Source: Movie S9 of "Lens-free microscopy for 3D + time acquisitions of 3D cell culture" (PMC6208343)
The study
The authors built a lens-free holographic microscope that works inside an incubator. It records a culture from many angles, and a 3D volume is computed from the holograms. They use it to follow RWPE-1 cells (non-cancerous human prostate epithelial line) in 3D culture for about eight days.

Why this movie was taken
It is a region of interest from the second experiment. Beads 10 µm across were mixed into the Matrigel at different depths as position markers for the matrix (ECM), and cells were then seeded on its surface. No drug or genetic treatment is described. Imaging is label-free: grey brightness is reconstructed signal, so cells and beads share one grey scale. Four panels show the same volume: apparently face-on (xy) at top left, two side views (top right, bottom left) and an oblique 3D view (bottom right). Axes are unlabelled. The clock is HH:MM since the start of culture, from 119:00 to 159:00; 41 frames, about 1 h apart. Voxels are 3.34 × 3.34 × 6.10 µm; no scale bar, and objects look stretched along z.

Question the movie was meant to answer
How do the cells and the surrounding matrix, as marked by the beads, change in position and shape over this period, if at all?

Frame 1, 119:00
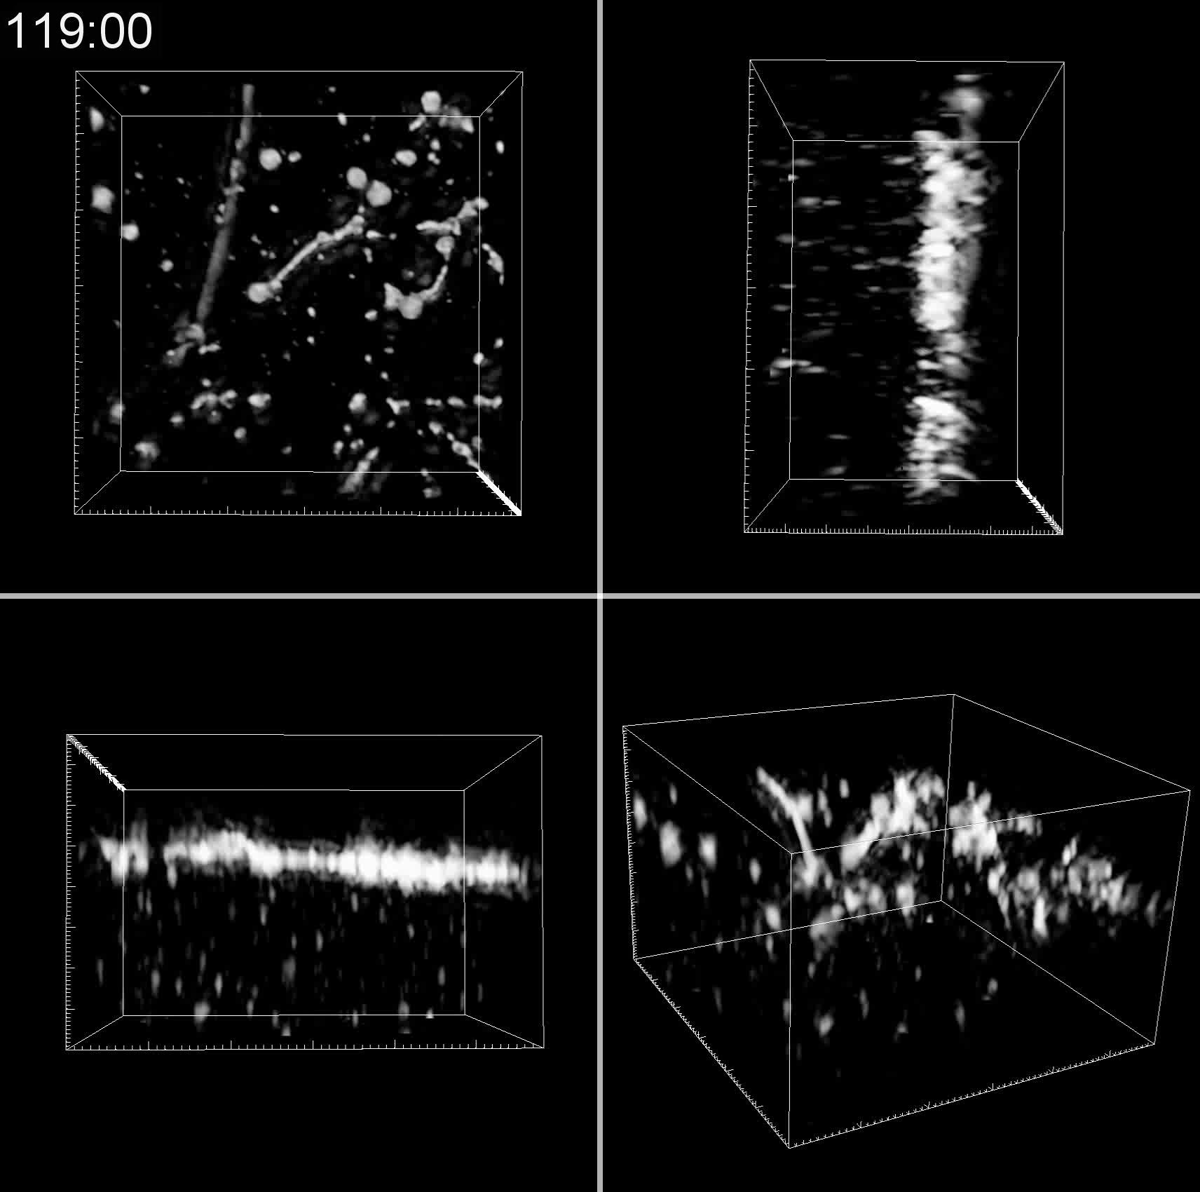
RWPE-1 cells are prostate epithelial cells that normally attach to basement membrane. Matrigel supplies that membrane's laminin and collagen IV, which the cells grip through integrins. In other Matrigel cultures these cells form acinus-like clusters and cord-like structures [PMC6214133]. Their actomyosin contraction, passed through those adhesions, can tug on the soft gel. The embedded beads cannot crawl, so they test this: a bead that shifts reports that the gel around it has moved, whereas cells may move by migrating, by being pulled by neighbours, or by riding on the gel.

After five days the culture is already organised. Most cells still occupy the surface where they were seeded, seen edge-on as one dense, slightly uneven layer, with sparse small specks in the gel beneath, most of them probably beads. Within the layer, rounded bodies too large to be beads, probably cell clusters, sit among cell cords, including a short curved one that ends in a rounded cluster. The long, smooth, pale band beside it is probably not a cell cord. The wider recording of this culture shows it at time zero, when the cells were still scattered, so it is more likely a crease or fibre in the gel. If so, it is a second marker of the matrix. Individual cells are not resolved, and small cells and beads look alike, so the coming movement must help separate them.

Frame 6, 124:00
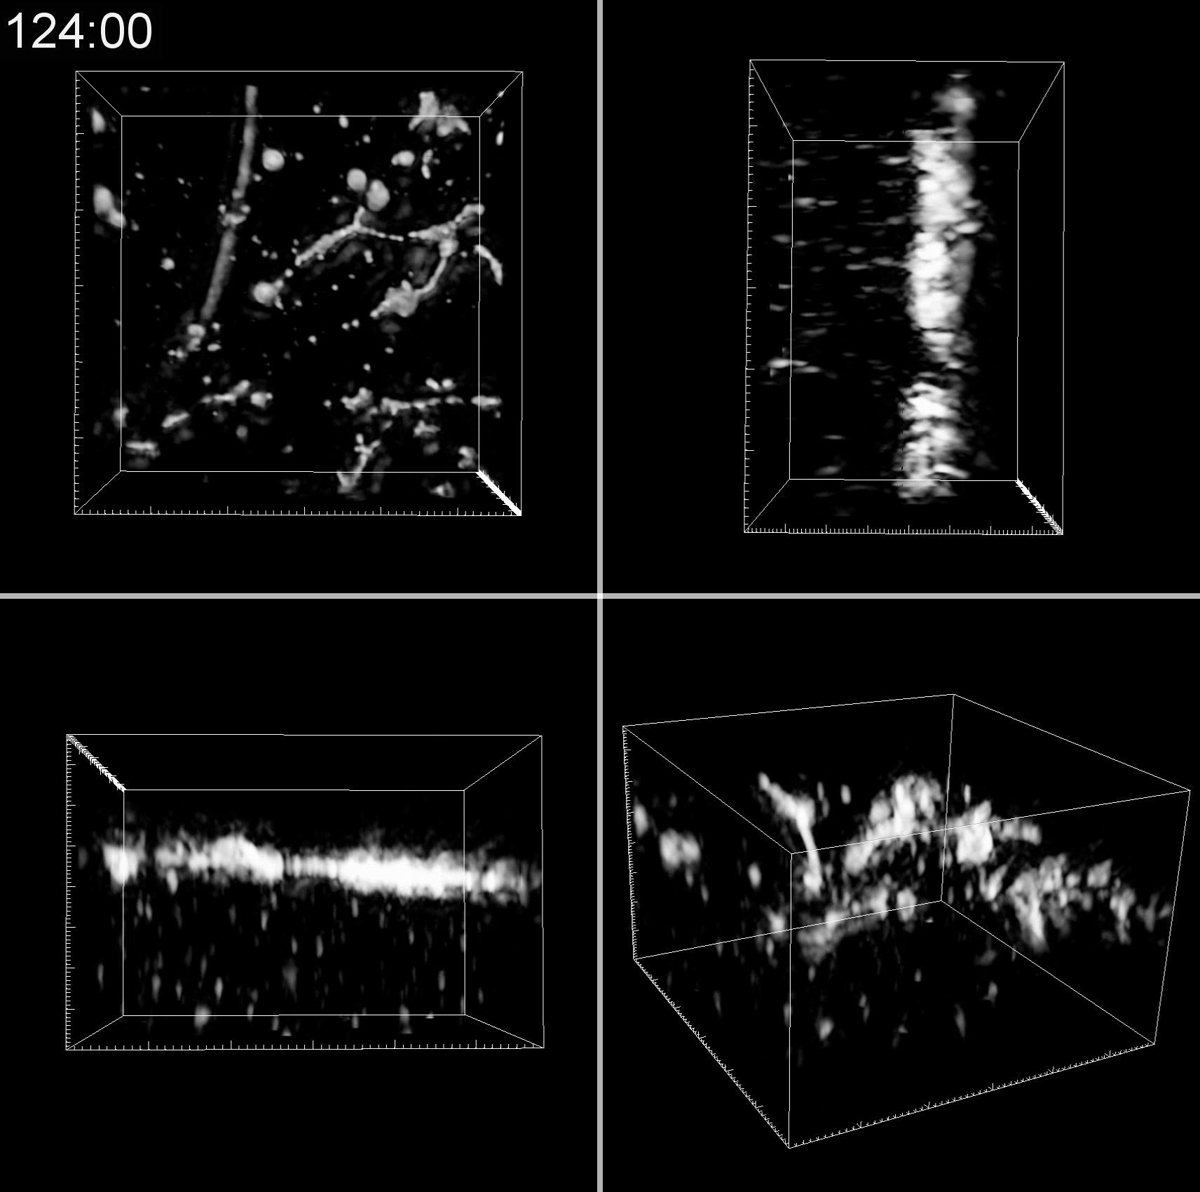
The surface cells are rewiring their cords, making one link and losing another. Within the first couple of hours, the short curved cord gained a thin, beaded bridge to the neighbouring branched group, and that bridge persists at 124:00. At its other end, the cord thinned to a string of dots and then separated from its rounded cluster, which barely moved. Probably cells crawled or extended protrusions toward their neighbours, perhaps guided by matrix aligned under traction, while actomyosin tension drew cells away from the weakening link. Very thin connections could remain below detection, so a true break is not certain.

The long pale band keeps its course, apart from a slight sideways shift of its lower part and small bodies, probably cells, changing position along it.

Beneath the layer, the specks hold their lateral positions to within a few micrometres. This supports their being beads and shows that the gel is not yet being pulled sideways by much, so the remodelling is mainly local to the surface. The specks and the cell layer do both settle slightly deeper, as if the upper gel were slowly compacting; a drift of the whole sample could look the same.

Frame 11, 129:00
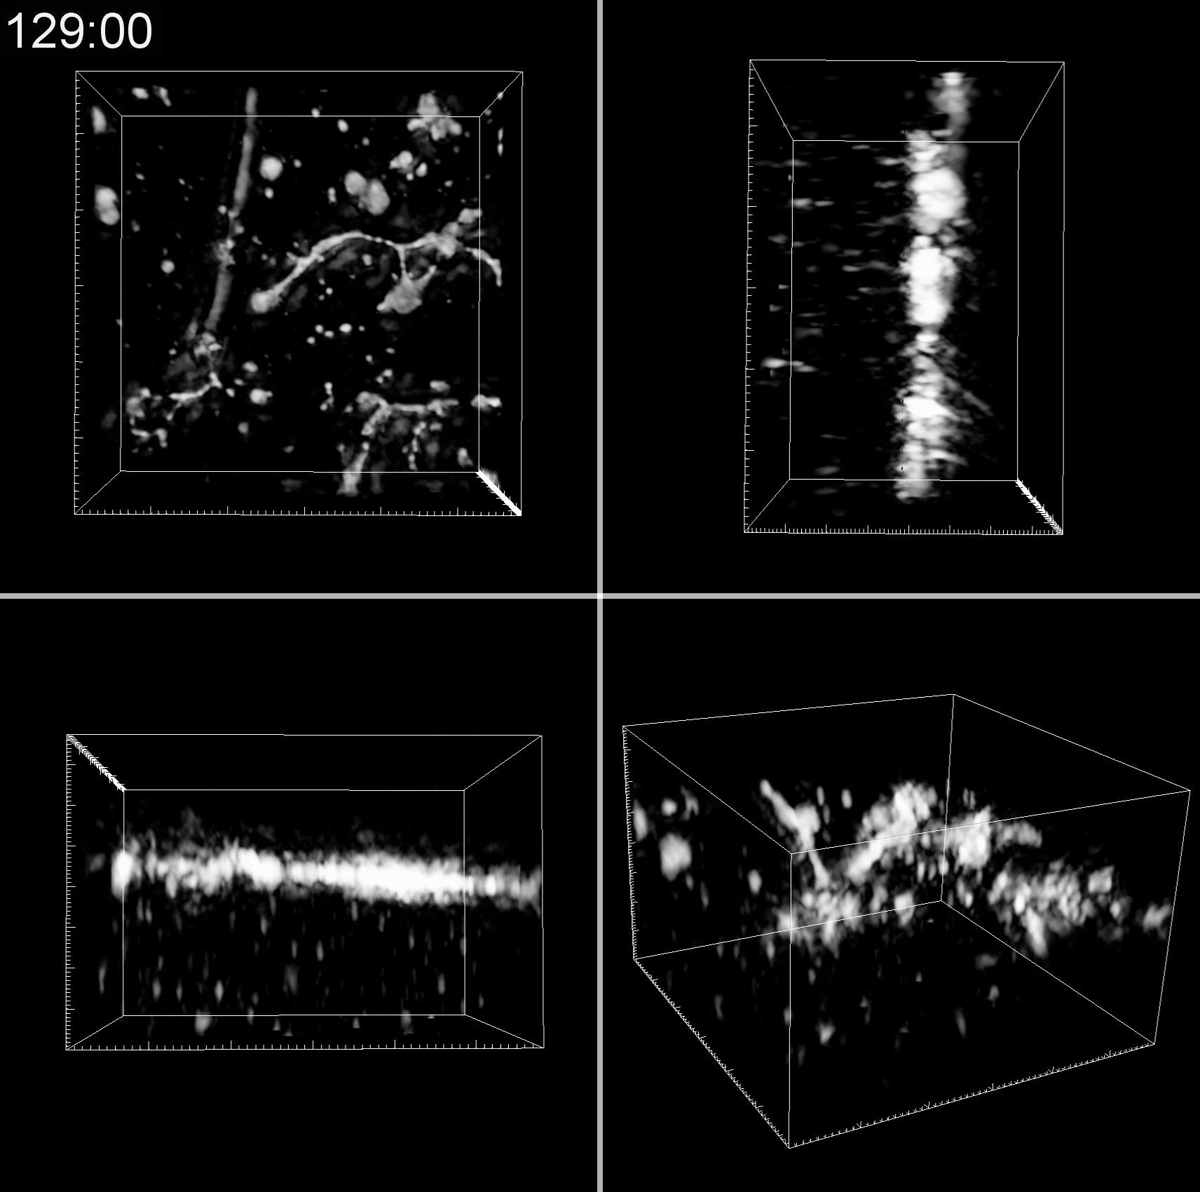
The surface cells are consolidating separate pieces into a more continuous network, and the gel around them is beginning to move. The rounded cluster was joined to the curved cord again by 128:00. At 129:00 the cord runs unbroken from that cluster through the branched group to a fragment beyond it, and a second stalk links it to the cluster below. The bridge to the branched group had opened a gap at 127:00–128:00, and the smooth line appeared within the last hour. That is fast for cells to build a link from nothing, so protrusions or thin cell chains probably already spanned the gaps and then thickened or filled with cells; a sharper reconstruction could also contribute.

Small bodies on the pale band slip along it toward its foot, at roughly 20 µm per hour; they are probably crawling cells, perhaps partly carried by the gel. A thin strand of cells below the band has also drawn close to its foot.

Most deep specks hardly moved sideways until 128:00. In the last hour the rounded body beside the band jumped about 15 µm toward the foot, and the paired bodies and some specks crept the same way. Many objects moving together, without links between them, suggest that contraction is starting to drag the upper gel.

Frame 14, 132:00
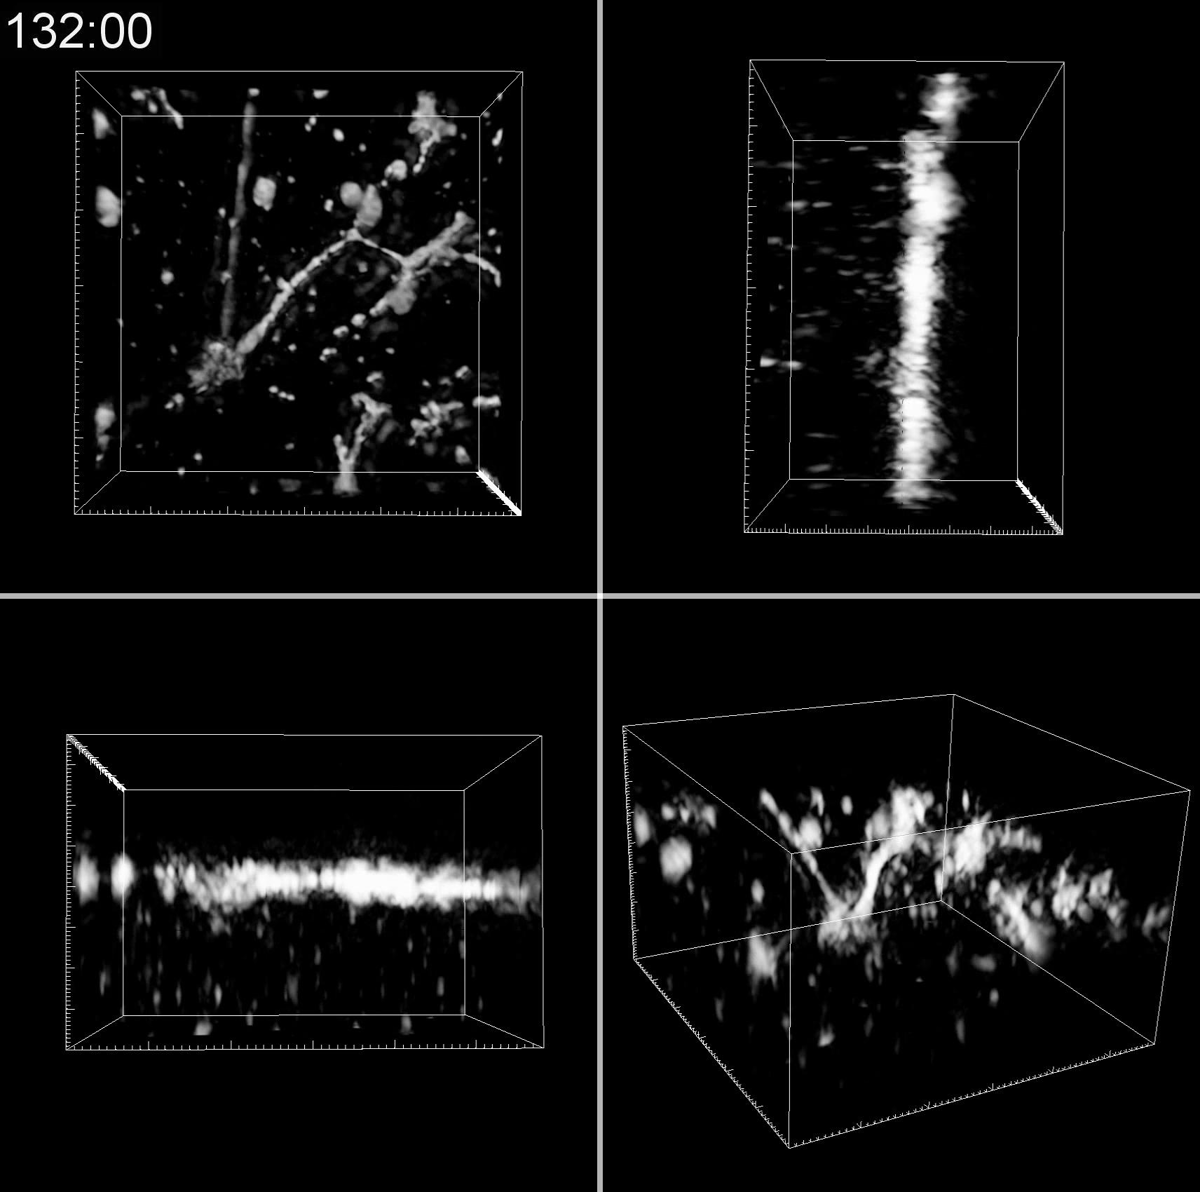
The cells pull the gel visibly inward as two cell masses join. The rounded cluster at the end of the curved cord advanced toward the foot of the pale band by 130:00 and met the cells there by about 131:00–132:00, forming a shared hub. The curved cord straightened, with a sharp bend near the paired rounded bodies. In the same hours, bodies with no visible link to the hub swept toward it: the one beside the band by about 65 µm and the paired bodies by about 30 µm, while the band itself thinned and straightened.

Specks deeper in the gel joined in. Those beyond the curved cord moved about 4–9 µm toward the hub and cord between 128:00 and 132:00, fastest around 129:00–131:00, whereas beads far away in the same culture moved only about 2 µm. A drift of the whole sample would not make movements converge, and beads cannot crawl, so this is matrix deformation by traction that weakens with depth and distance. Actomyosin contraction passed through integrins is the likely source, though the movie does not report force directly.

Meanwhile, the strand beyond the hub broke up and cells compacted toward it. The stalked cluster drew into the branched group, and a cross-link in the lower network separated, so consolidation has costs elsewhere.

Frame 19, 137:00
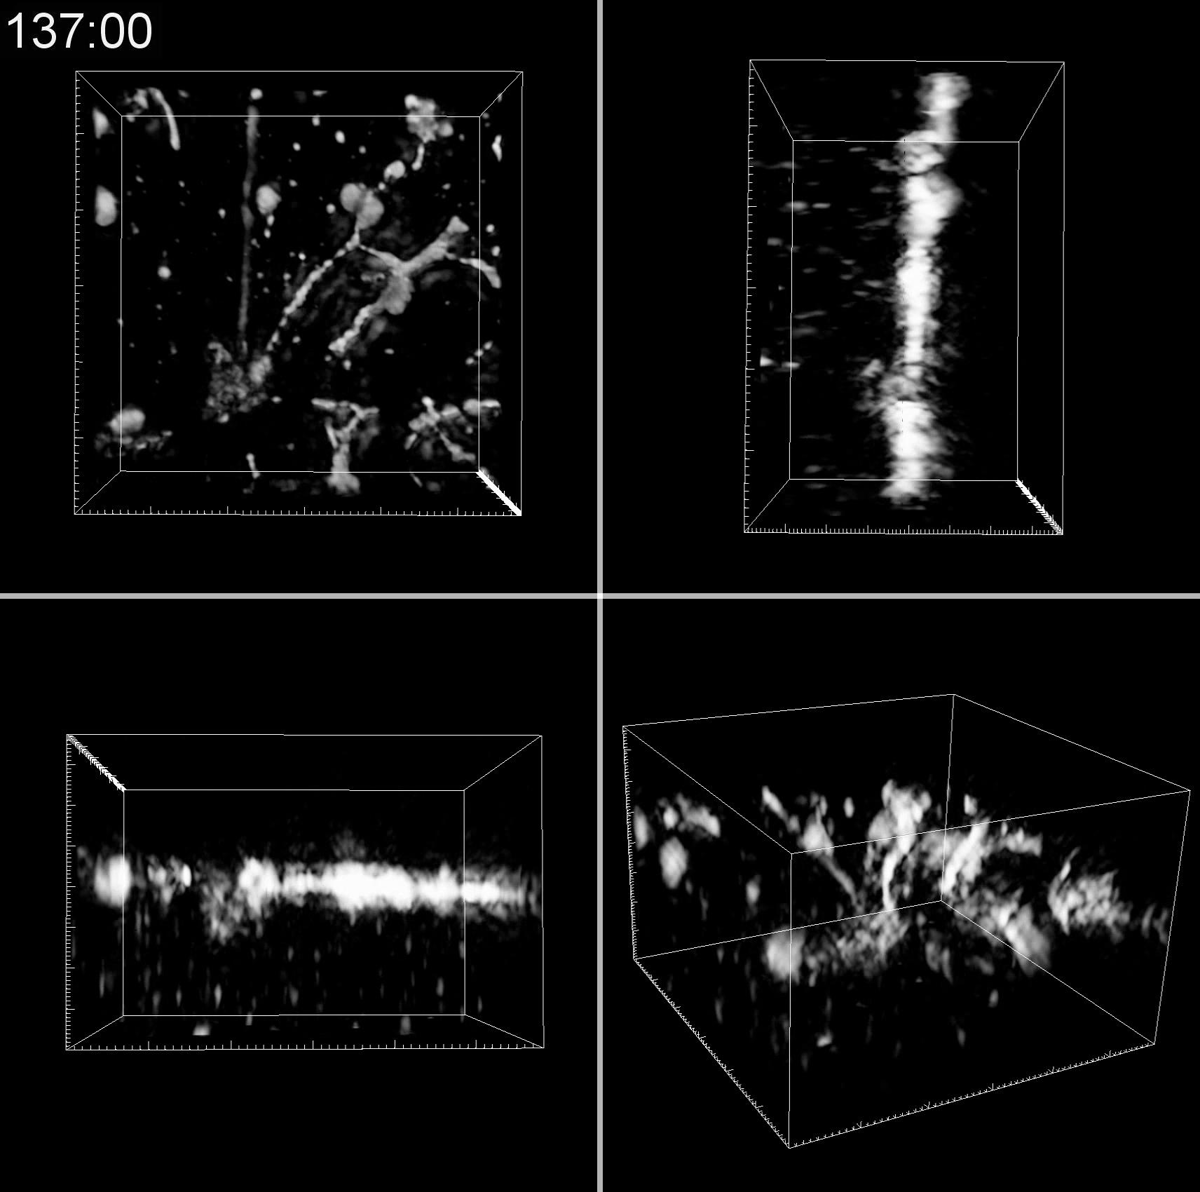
The inward pull on the gel eases, while the hub's mass spreads and the cord that feeds it thins. The curved cord parted near its bend at 134:00. A gap remained at 135:00, and a beaded strand restored the connection by 136:00–137:00. The gel's inward movement slowed sharply at about this time: the body beside the band advanced a further 15–20 µm by 136:00 and then stopped, and specks around the network also levelled off. Losing a tensioned link could explain both, though the order does not prove it. The body and most specks did not spring back, so the gel probably yielded or was remodelled, or other cell links still hold it.

The hub also slid sideways by about 65 µm after 133:00, and the lower part of the pale band swung with it. The hub's textured mass now fans below the layer toward the gel. Its cells may be pressing or crawling into the matrix, or the gel there may be puckered by the pull; poor axial resolution makes depth uncertain.

Elsewhere, dots beside the branched group fused into a smooth limb, probably a cell chain closing its gaps, while a distant rounded body moved inward.

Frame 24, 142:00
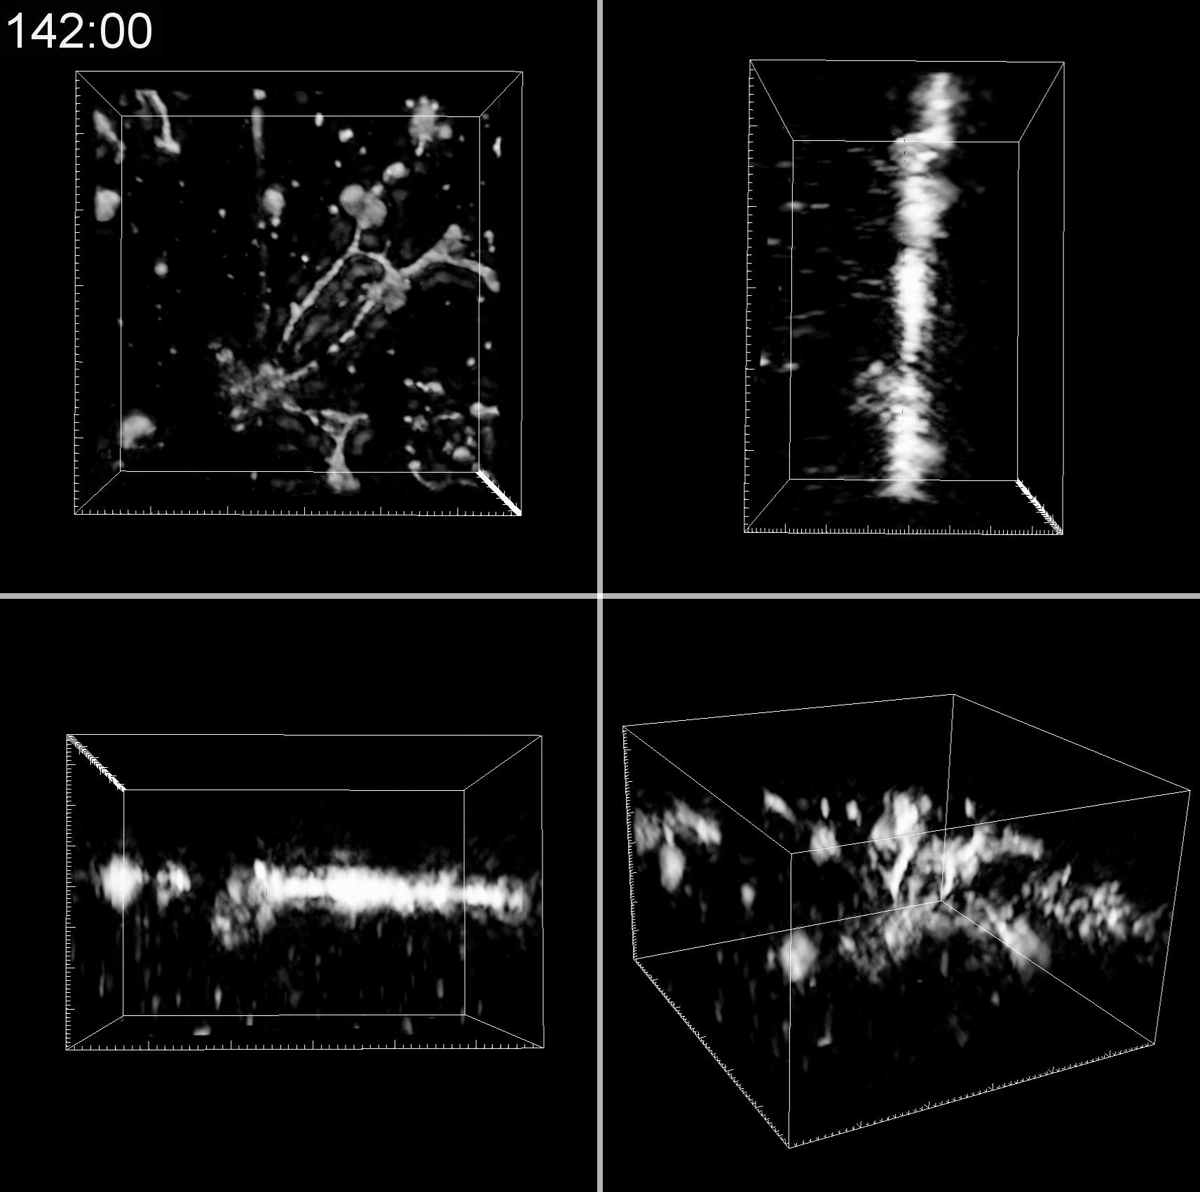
The hub's cells are changing partners, building links to the lower network and the branched group while the pale band beside them fades. The band lost contrast progressively from 138:00 and is now a stub with a barely detectable trace that leans toward the displaced hub. As it is probably a gel crease or fibre, stretching and smoothing of the surface could erase it; tilting out of view is another possibility.

On the hub's other side, dots bridging to the Y-shaped lower cluster by about 140:00 have become a nearly continuous arm. A limb of the branched group almost reached the hub at 140:00, then broke into dots, and a short arm from the hub now points back at it. The group's body has slimmed, so its cells have probably moved out along the limb. The hub acts as a mobile junction.

The neighbouring lower network has broken into scattered pieces, so remodelling still costs links. The deep specks were nearly still sideways over these hours, mostly within about 3 µm, and kept the inward shift they gained earlier. Near the surface, the band's remains, the body beside it and nearby dots slid about 15–20 µm sideways together, in the direction the hub had gone. Traction is therefore still moving the shallow gel, at a slower pace.

